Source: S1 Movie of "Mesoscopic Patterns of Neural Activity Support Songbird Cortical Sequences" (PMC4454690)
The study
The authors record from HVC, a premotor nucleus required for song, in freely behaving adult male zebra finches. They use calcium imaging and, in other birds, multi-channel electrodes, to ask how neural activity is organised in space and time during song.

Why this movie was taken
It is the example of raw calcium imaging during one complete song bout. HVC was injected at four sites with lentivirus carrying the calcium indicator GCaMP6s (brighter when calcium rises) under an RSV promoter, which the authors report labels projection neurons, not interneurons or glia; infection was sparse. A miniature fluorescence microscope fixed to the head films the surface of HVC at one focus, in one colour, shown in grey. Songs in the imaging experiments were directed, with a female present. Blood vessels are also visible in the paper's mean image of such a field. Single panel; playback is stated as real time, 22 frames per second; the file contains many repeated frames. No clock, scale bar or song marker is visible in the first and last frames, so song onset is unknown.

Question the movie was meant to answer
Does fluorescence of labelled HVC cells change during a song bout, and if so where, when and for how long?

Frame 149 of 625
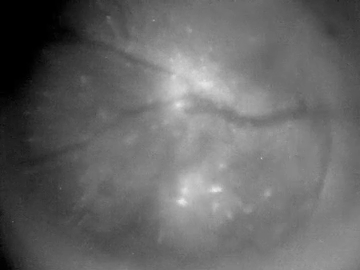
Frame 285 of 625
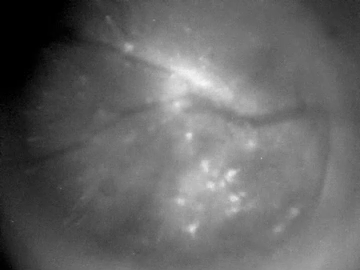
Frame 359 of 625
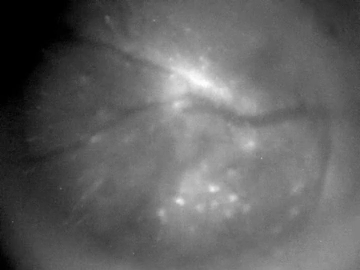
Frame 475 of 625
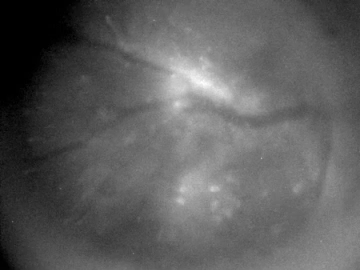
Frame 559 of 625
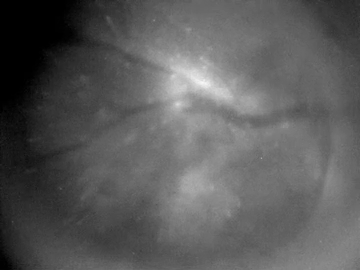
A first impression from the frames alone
One cell group fires one time fewer than the repeating unit, as if it marks 'another unit follows'. In the kymograph, cells toward the curved vessel peak about 2, 3, 2, 2 and 1 times in the five rounds, while an upper-group trace peaks about 1, 2, 1, 1 and barely or not at all. At closely matched delays from the leader (about 1.0 s, frames 221, 326 and 432), the lower-margin cell is lit in all three, but the upper group and the two distant somas are lit only in the first two. Round five therefore did not lose all its late activity; it lost this group selectively. If each peak is one motif, these cells fire at the link between motifs and not as a fixed part of every motif. In most published descriptions HVC projection neurons are locked to a fixed moment in each motif, so activity that depends on continuing would be notable. The alternative is a late syllable dropped from every final motif. The motif identity is inferred because there is no sound.

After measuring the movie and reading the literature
Some song cells fire only between repeated phrases
In one zebra finch song bout, 6 of 27 clearly active HVC cells lit up in all five gaps between repeats of a short unit and after none of the five last repeats, most simply (but untested without sound) because they belong to sounds sung between the repeats and the last round stopped early.

Three deciding tests could not be run: there is no sound, no second bout, and no check of the true frame rate. What follows separates timing, which is seen, from cause, which is inferred.

Seen. The bout has five rounds. A repeating unit, marked by cells near the curved vessel and the lower-margin cell, occurs 2, 3, 2, 2 and 1 times. The soma below the main vessel fires 1, 2, 1, 1 and 0 times, between units. A fixed-criterion scan found 27 active cells: 6 fire in 5 of 5 links and after 0 of 5 last units, including both distant somas the first reader named. In round five those two changed by under 3 grey levels, against 52 to 91 earlier, without background subtraction and at three ROI sizes. The observation is confirmed.

Not clean. Three further link cells are imperfect (4, 4 and 3 of 5 links), failing in the second link of round two, where cell 23 was at baseline. Cells 2, 5 and 14 also show small rises at some round onsets. Nine of the 27 fit no class.

The first reader's interpretation needs changing. The lower-margin cell at frame 432 is decaying from its rise at 417, and its second-unit event is missing like the rest. Round five did not lose one group selectively; it stopped after one unit. Nor is the group one signal: its cells fire in order, about 0.15 to 0.43 s after the unit, repeatably, as sparse sequential coding would.

Inferred. Three cells fire at every round onset and at none of the five later units, so a unit is probably not a whole motif. The paper's example song contains a complex sung twice with two other syllables between; I read its spacing as 0.56 to 0.64 s, against 0.60 s here at the stated rate. The vessel pattern suggests the same bird. Link cells may therefore simply belong to the intervening syllables. A cell active between two units necessarily precedes the second, so prediction of continuation is not shown; a link without a following unit never occurred. A connecting note between motifs remains possible.

What remains is a tidy exclusion at ten units: the six cells when another unit follows, cell 13 (5 of 5) and cell 22 (4 of 5) when none does. Whether this anticipates the sound is untested.

The source paper does not report this in the parts read. The nearest opened study images HVC-RA cells that mark phrase beginnings and ends. I judge this a new case of a known kind, in one bout of one bird.

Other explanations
1. Link between whole motifs, such as a connecting note (about 20%). For: the counts would be motifs minus one. Against: 3 of 27 cells (16, 20, 39) fire at every round onset and at 0 of 5 later units, and 0.60 s is shorter than the roughly 1.1-1.4 s song of Fig 2. Needs audio; not run.
2. Cells that predict or command 'another unit follows' (about 10%). For: cell 4 rises 0.09-0.27 s before the next unit in 5 of 5 links. Against: any cell active between two units must precede the second, and the cells are staggered. The deciding test, a link that starts without a following unit, occurred 0 times; not testable here.
3. Late syllable dropped from the end of every round. This differs from the best explanation only in where the sound sits; not separable without audio.
4. Artefact (about 3%). Against: large raw changes at three ROI sizes, drift at most 0.1 px where tested, almost no saturation. A roughly 30-frame coding rhythm exists in frame differences; event times do not follow it. Bleed-through may explain the small onset rises of cells 2, 5 and 14.

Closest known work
Nearest opened: PMC6592689 (passages). Same: HVC calcium imaging, neurons marking the start and end of song phrases, including a sharp rise after song offset in peri-song cells. Differs: the passages read do not describe cells firing between repeats and absent after the last one. Left as new: the within-round count (links = units minus 1) in 6 of 27 cells, with 2 cells doing the converse.
PMC4454690 (source, opened): same preparation, likely the same bird; song-locked cells with one or two peaks; no analysis by round.
PMC12247668 (passages): HVC stimulation truncates song and restarts the motif; mentions syllables that normally link motifs. Manipulation, not these cells.
PMC3403597 (abstract only): zebra finch HVC cells burst once per song sequence; branched-chain model in Bengalese finches.
From memory, not opened: transition-specific HVC cells in Bengalese finches and history-dependent cells in canaries. Leads only.

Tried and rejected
- Fixed +4 to +12 frame windows seemed to remove round two's second link; windows spanning the real interval recovered it for 6 cells but not 9, 11 and 23.
- A scan of the 60 most variable ROIs with fixed criteria, to avoid hand-picked cells, left 27; 9 fit no class.
- Tight unit windows undercount cells 3 and 1, whose rises are staggered; reported rather than retuned.
- Onset counts for cells 9, 15 and 23 in a check overlap their own link events (207-209), so they are not onset responses.
- Matching single cells to Fig 2E was rejected: different crop and scale.
- Decay constants of 0.40-0.86 s at 22 fps or 0.29-0.63 s at 30 fps do not settle the frame rate.
- Slow brightening in the upper band (ROIs 19, 25, 28) was excluded.
- Searches did not retrieve the classic transition-cell papers; absence from print is not claimed.

